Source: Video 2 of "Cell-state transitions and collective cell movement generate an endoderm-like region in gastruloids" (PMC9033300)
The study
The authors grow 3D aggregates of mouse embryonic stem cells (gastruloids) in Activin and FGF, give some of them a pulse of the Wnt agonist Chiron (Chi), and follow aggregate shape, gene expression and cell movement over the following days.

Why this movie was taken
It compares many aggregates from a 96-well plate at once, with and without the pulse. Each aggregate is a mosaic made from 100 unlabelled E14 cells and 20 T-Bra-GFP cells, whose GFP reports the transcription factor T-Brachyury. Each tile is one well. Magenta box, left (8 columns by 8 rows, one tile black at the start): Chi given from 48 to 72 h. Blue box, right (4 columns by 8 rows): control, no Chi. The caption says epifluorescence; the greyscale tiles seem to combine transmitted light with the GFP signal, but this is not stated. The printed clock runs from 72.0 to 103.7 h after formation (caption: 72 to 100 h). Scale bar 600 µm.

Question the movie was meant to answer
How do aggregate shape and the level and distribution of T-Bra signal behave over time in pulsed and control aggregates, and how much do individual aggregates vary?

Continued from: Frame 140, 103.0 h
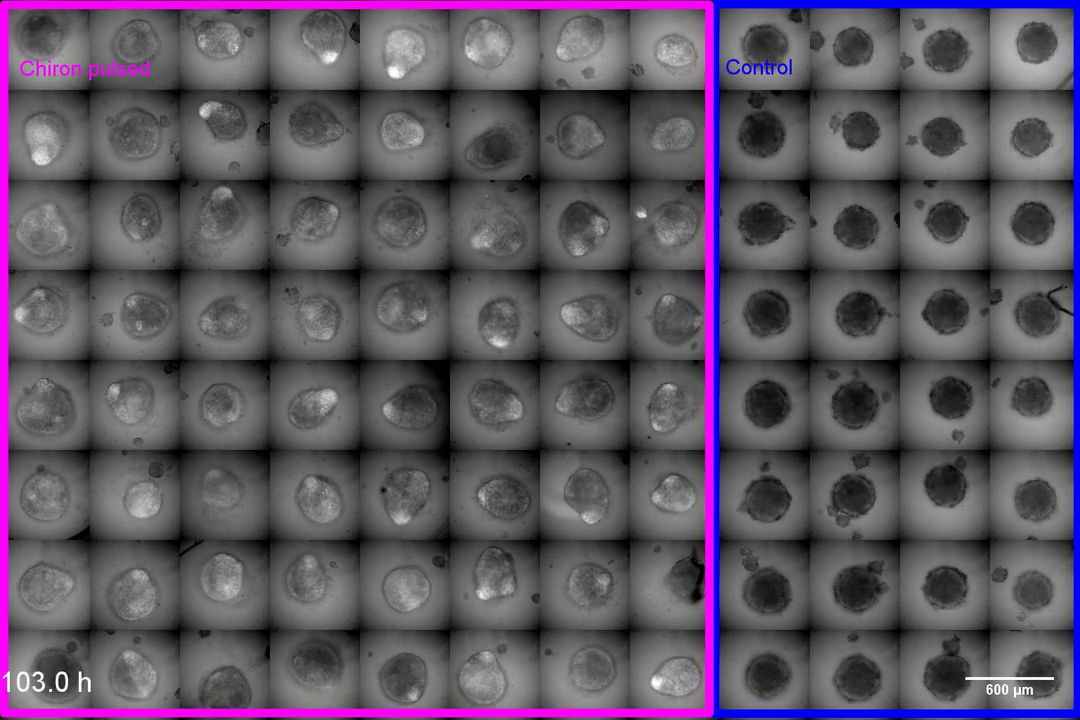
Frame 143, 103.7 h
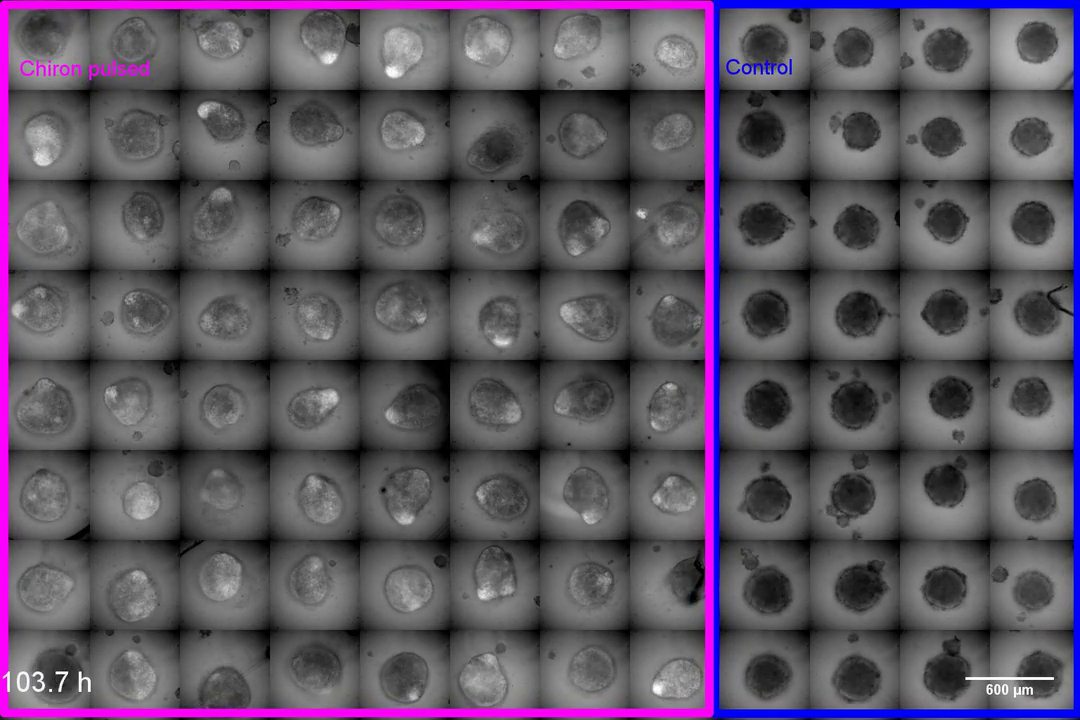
The polarised gastruloids hold their axis through this last 40 minutes, with little further change. T-Bra-GFP caps stay at the same ends of the same aggregates, and in a couple the capped end looks slightly more knob-like, the neck behind it a little clearer. That is at the limit of what can be resolved, but it continues the slow lengthening already under way. The T-positive domain is therefore stable over tens of minutes while the tissue around it reshapes over hours, as expected if cells rearrange gradually beneath a maintained T pole.

By the end, pulsed aggregates range from capped and tapered, through oval with broad signal, to nearly round and diffuse. They may be at different points on one path, or some may never polarise; the movie stops too early to tell. Controls remain round without detectable T, so over this window Activin and FGF without the Chiron pulse have not visibly produced either response.

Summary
Gastruloids begin as symmetric stem-cell balls. Chiron stabilises β-catenin, and by 72 h most pulsed aggregates express T-Brachyury as speckles spread through round bodies. Controls in Activin and FGF lack detectable T. Until about 88 h the pulsed balls stay mostly round and smooth away fused clumps, as cohesive, fluid-like tissue would. Both groups grow; controls go from about 225 to 310 µm across and darken strongly as they thicken. Measured against them, T-Bra-GFP rises until about 80 h, roughly levels off, and falls clearly in the centre of most pulsed aggregates only between 92 and 96 h. By 92 h a few are oval and at least two have a compact T patch near one edge; by 96 h such patches are common, and by 99 h patch and tapered end often coincide. By 103 h some elongate, with a compact T cap at the narrow or knob-like end, probably the future posterior. Sorting of T-positive cells, local persistence of T, or both could build this pole. Companion movies of the same study show T-Bra-GFP lost from one side while it persists on the other, which supports local loss without excluding sorting. Controls remain essentially round, apart from shoulders where clumps attach or fuse.

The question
The movie answers this clearly for the group difference and partly for the rest. Pulsed aggregates move from round with diffuse T (72 and 84 h), through slight ovality and the first patches (92 h), to polarised T and tapering (99 and 103.7 h); controls show neither response. The share of pulsed aggregates clearly longer than wide rises from about one in ten at 92 h to more than two in five at 103.7 h. Variation is wide: at the end some have a sharp cap, others are oval with broad signal, and some remain nearly round. Levels can be compared only roughly, because transmitted light, growing tissue thickness, a slow fall in field brightness, mosaic reporter number and rolling all affect them. Re-centring at about 99 h, in both groups, also complicates small shape comparisons. Final outcomes and cell-level mechanism remain open.

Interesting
1. A few pulsed aggregates show two separate T-bright regions late (99 and 103.7 h), one with both at corners of a blunt end. They may be competing poles that later merge, or one ring-shaped domain seen edge-on. Confidence: moderate for the pattern, low for its meaning. Test: light-sheet imaging to 120 h.

2. Early brightness is a poor predictor of polarisation: across 54 pulsed wells, brightness at 72 h does not correlate detectably with how strongly the brightest region stands out at 103.7 h. Some very bright aggregates end diffuse, while some modest ones form strong caps, so spatial organisation may matter more than total T. Confidence: moderate for the pattern, low for the cause. Test: track each well, normalising T-Bra-GFP to a constitutive marker in every reporter cell.

3. Controls keep knobbly rims, whereas many pulsed outlines become smoother by 92 h. Wnt may alter surface adhesion, tension or retention of dying cells. Confidence: moderate for the appearance, low for the cause, since focus could contribute. Test: stain E-cadherin, phospho-myosin and cleaved caspase-3, and measure surface tension by micropipette aspiration.

